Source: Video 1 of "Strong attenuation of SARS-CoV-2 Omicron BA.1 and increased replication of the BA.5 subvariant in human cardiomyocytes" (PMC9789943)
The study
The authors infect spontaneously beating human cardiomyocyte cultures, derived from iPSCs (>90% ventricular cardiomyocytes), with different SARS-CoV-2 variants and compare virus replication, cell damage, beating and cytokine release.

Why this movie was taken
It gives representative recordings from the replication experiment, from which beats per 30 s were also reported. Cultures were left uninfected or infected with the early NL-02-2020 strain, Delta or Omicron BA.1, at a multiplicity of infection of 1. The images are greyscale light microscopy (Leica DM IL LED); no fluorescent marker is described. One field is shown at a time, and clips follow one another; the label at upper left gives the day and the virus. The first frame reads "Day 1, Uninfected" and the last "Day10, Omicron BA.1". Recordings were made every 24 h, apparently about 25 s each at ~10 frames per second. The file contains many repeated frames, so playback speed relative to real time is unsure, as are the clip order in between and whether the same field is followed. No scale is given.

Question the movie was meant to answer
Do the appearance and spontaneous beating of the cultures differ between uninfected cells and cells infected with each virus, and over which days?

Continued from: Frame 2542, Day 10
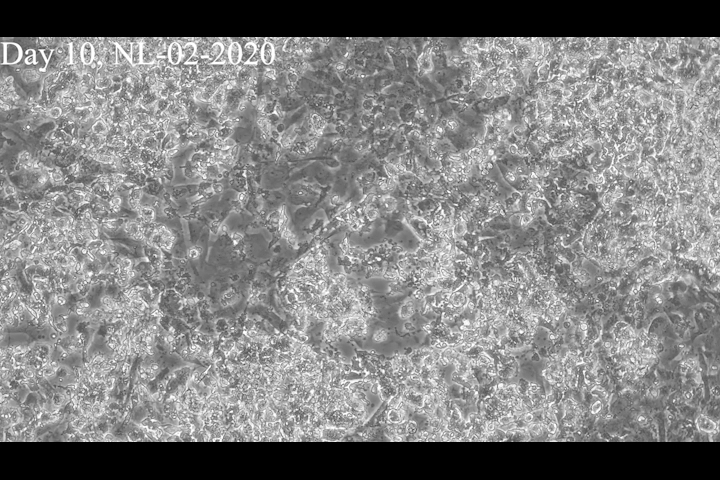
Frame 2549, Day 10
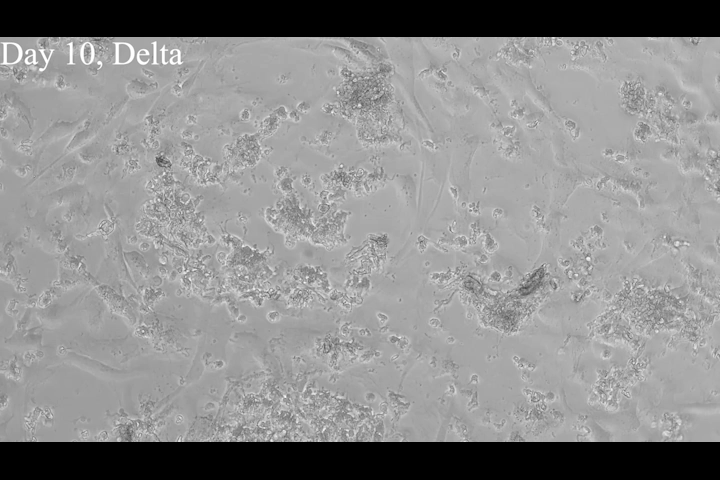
By day 10 the Delta culture remains broken up, with no sign that the tissue lost by day 7 has been rebuilt. Its dense material survives only as isolated granular clumps and scattered rounded bodies, probably dead cardiomyocytes and fragments held together by residual junctions or matrix. One V-shaped clump has dark, thickened arms, as if a remnant of sheet had peeled and folded under its own tension. Gap-junction conduction between such separated remnants is unlikely.

Very thin cells, some broad and some drawn into long spindles, spread faintly between and alongside the clumps, so not all the smooth area is exposed substrate. They look fibroblast-like and are probably less permissive non-myocytes, though flattened cardiomyocytes are possible; whether they have spread or multiplied since day 7 cannot be judged from a different field. The NL-02-2020 field kept more granular material, which could reflect less detachment, sampling or washing. This single frame cannot test beating.

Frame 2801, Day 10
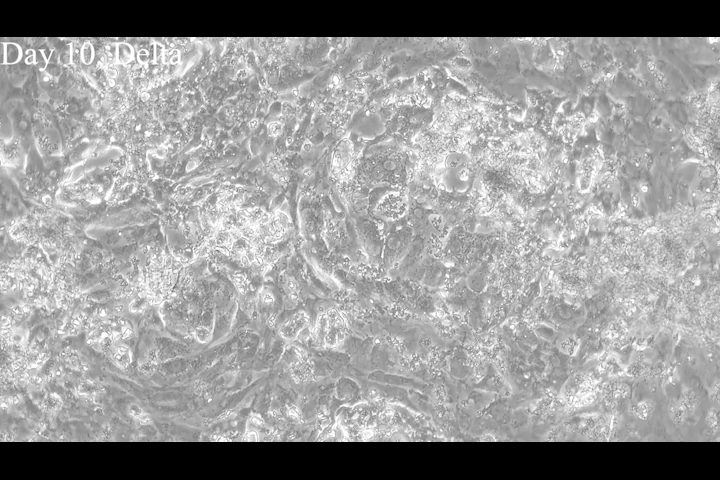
The Delta culture does not beat at any point in its day 10 clip: the clumps, the folded V-shaped remnant and the thin spindle cells between them hold position, and no remnant shortens or tugs on a neighbour. Apart from slight, unsynchronised stirring of loose material, probably carried by the medium, nothing moves. The uninfected day 10 sheet beats plainly, so this silence reflects lost contraction in largely dead, separated tissue rather than culture age. The thin cells keep their spread shape, so their adhesion persists.

The scene then cuts to a densely covered culture. Its label still reads Delta, but the caption has lagged a cut before and Omicron BA.1 is the closing condition, so this is probably Omicron rather than Delta tissue recovering within seconds. Elongated cells still curve in bundles around compact islands, so much attachment survives. Coarse, bright granular patches and rounded bodies lie among them, and smooth, swollen-looking profiles could be vacuoles or blebs. Dying cells are plausible here, suggesting damage less destructive than Delta's, but dense, piled tissue could look similar. One frame cannot test beating.

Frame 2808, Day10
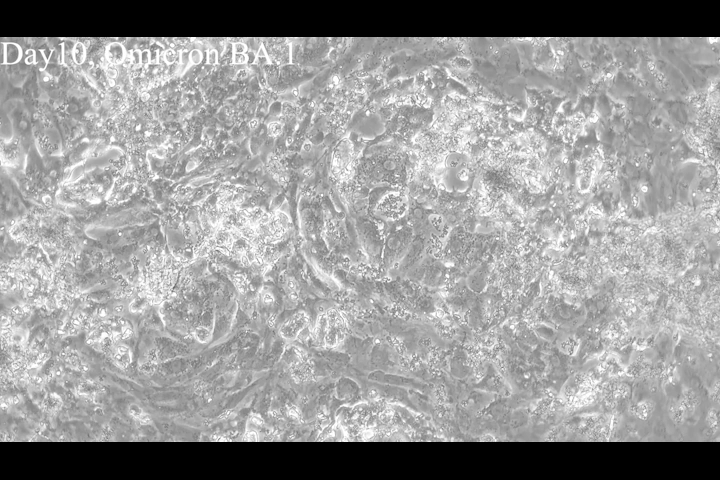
The densely covered tissue is now labelled Omicron BA.1 with every landmark unchanged, so the previous caption had lagged the cut and no Delta culture recovered. At day 10 the Omicron-infected cells therefore still form a mostly joined layer, where the Delta field kept only separated clumps.

The layer shows no clear beat: the curved bundles, compact islands, smooth swollen profiles and rounded bodies all hold position. Granules in the mat beside the flat cells sharpen slightly without moving, which just after a cut is probably image compression rather than relaxation. Two samples could also both fall between twitches.

Compared with Omicron's day 7 field, coarse granular material is more widespread here, so slower, progressive cell death is plausible, but different fields and dense, piled tissue could also explain it. Retained architecture fits weaker replication or lower cytopathicity than Delta, which these images cannot separate, and it does not show that the tissue still contracts.

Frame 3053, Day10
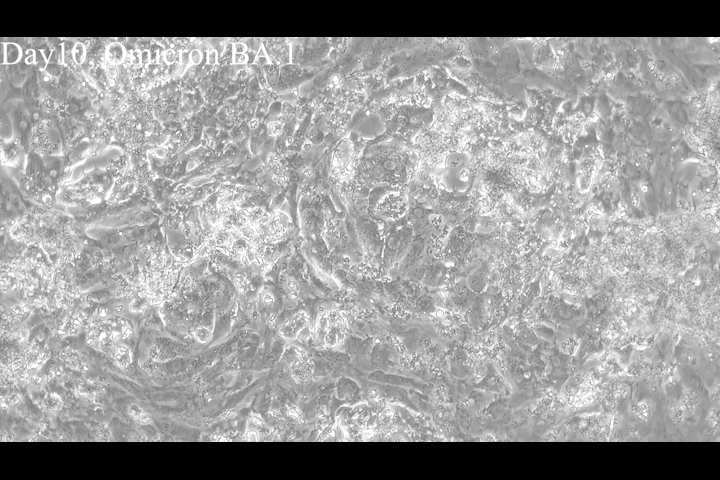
The Omicron BA.1 culture does not beat anywhere in this field through the closing clip. The swollen-looking folded profile, the smooth elongated cell below it and the cracked granular mat nearby keep their outlines and spacing, and no region shows a shared, reversible displacement, although twitches far smaller than those of the uninfected day 10 sheet would have stood out. That sheet beats about eleven times in a clip of equal length, so culture age alone does not explain the silence. Infection is the likeliest cause, through loss of pacemaking, conduction or shortening in the remaining cells or death of many cardiomyocytes. At day 7 only one mound in this virus's field was beating, so a beating mound outside this different field cannot be excluded.

No cell visibly rounds up, detaches or blebs, so the remaining junctions and substrate contacts hold. The cracks in the mat neither widen nor close; they are probably old splits in dead or dying material that is no longer under active tension, though dense living tissue could look similar. Omicron's clearest difference from Delta here is the retained cell layer, which has outlasted visible contraction.

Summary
Human iPSC-derived cardiomyocytes work as a joined sheet: gap junctions spread spontaneous action potentials, calcium release shortens sarcomeres, and junctions and substrate anchorage carry the pull. At day 1 all four cultures were largely continuous and all four beat repeatedly. The Omicron BA.1 field was unevenly built, yet its separate thick mounds kept a shared rhythm. Uninfected tissue stayed continuous at days 7 and 10, with bright-rimmed ovals, and beat strongly and in step across the field, about eleven times or more per clip.

By day 7 the NL-02-2020 culture had become rounded bodies, granular clumps and thin attached cells, and Delta had been reduced to separated clumps and strands. Neither beat, and neither looked repaired or beat at day 10; only loose material and one released thread moved. Virus-driven cardiomyocyte death and loss of adhesion is the likeliest cause, probably following productive replication. Omicron BA.1 kept most of its cover at day 7, with one central mound contracting six times while the rest of the field stayed still. At day 10 it remained mostly joined but showed no beat. Weaker replication or lower cytopathicity could explain this slower course.

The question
The movie largely answers the question for the fields shown. Appearance: the day 1 frames show no obvious virus-related damage, whereas days 7 and 10 show NL-02-2020 and Delta broken up, uninfected tissue continuous, and Omicron BA.1 mostly retained with possible damage.

Beating: all cultures beat at day 1. At day 7 uninfected tissue beats throughout, Omicron in one mound only, and NL-02-2020 and Delta not at all. At day 10 only uninfected tissue beats. The loss in NL-02-2020 and Delta therefore falls between days 1 and 7, and in the Omicron fields between days 7 and 10, if they represent their wells. Because uninfected tissue of the same age beats plainly, the silence is best assigned to infection. In other work SARS-CoV-2 also progressively impaired the electrical and contractile function of human cardiomyocytes and killed them (PMC7881699).

The limits are one unmatched field per condition, no views between these days, and sampling too coarse for rates or rhythm. NL-02-2020 and Delta cannot be ranked. Delta's smaller day 1 movement could be early weakening or simply its field.

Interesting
Thin, spread cells stay attached among the wreckage in NL-02-2020 and Delta at days 7 and 10. They may be non-myocytes that resist infection, since cardiac fibroblasts did not support productive infection in other work (PMC8128284), or flattened surviving cardiomyocytes. Their presence is clear; their identity is uncertain. Staining for troponin, vimentin, ACE2 and viral nucleocapsid would separate these.

Smooth, bright-rimmed ovals are prominent in uninfected tissue at days 7 and 10, and similar ones appear in the uninfected day 4 and 6 cultures of the paper's companion movie. They could be fluid-filled cavities or compacted clumps formed as the sheet matures under tension. I am fairly confident they do not need virus, but unsure what they are. Confocal z-stacks with membrane and actin dyes, following one field daily, would show their structure and origin.

Omicron's contraction is confined to one mound at day 7 and absent from the day 10 field, while the cell layer persists, so structure outlasts contraction. Dying cardiomyocytes, broken coupling between mounds or failed pacemaking could each do this. The companion movie's BA.1 fields, infected at a lower dose, still beat widely at days 4 and 6, which fits a slow loss but is not a matched comparison. Calcium or voltage imaging with electrical pacing, in matched uninfected and Omicron wells, would distinguish failed pacemaking, conduction or contraction.

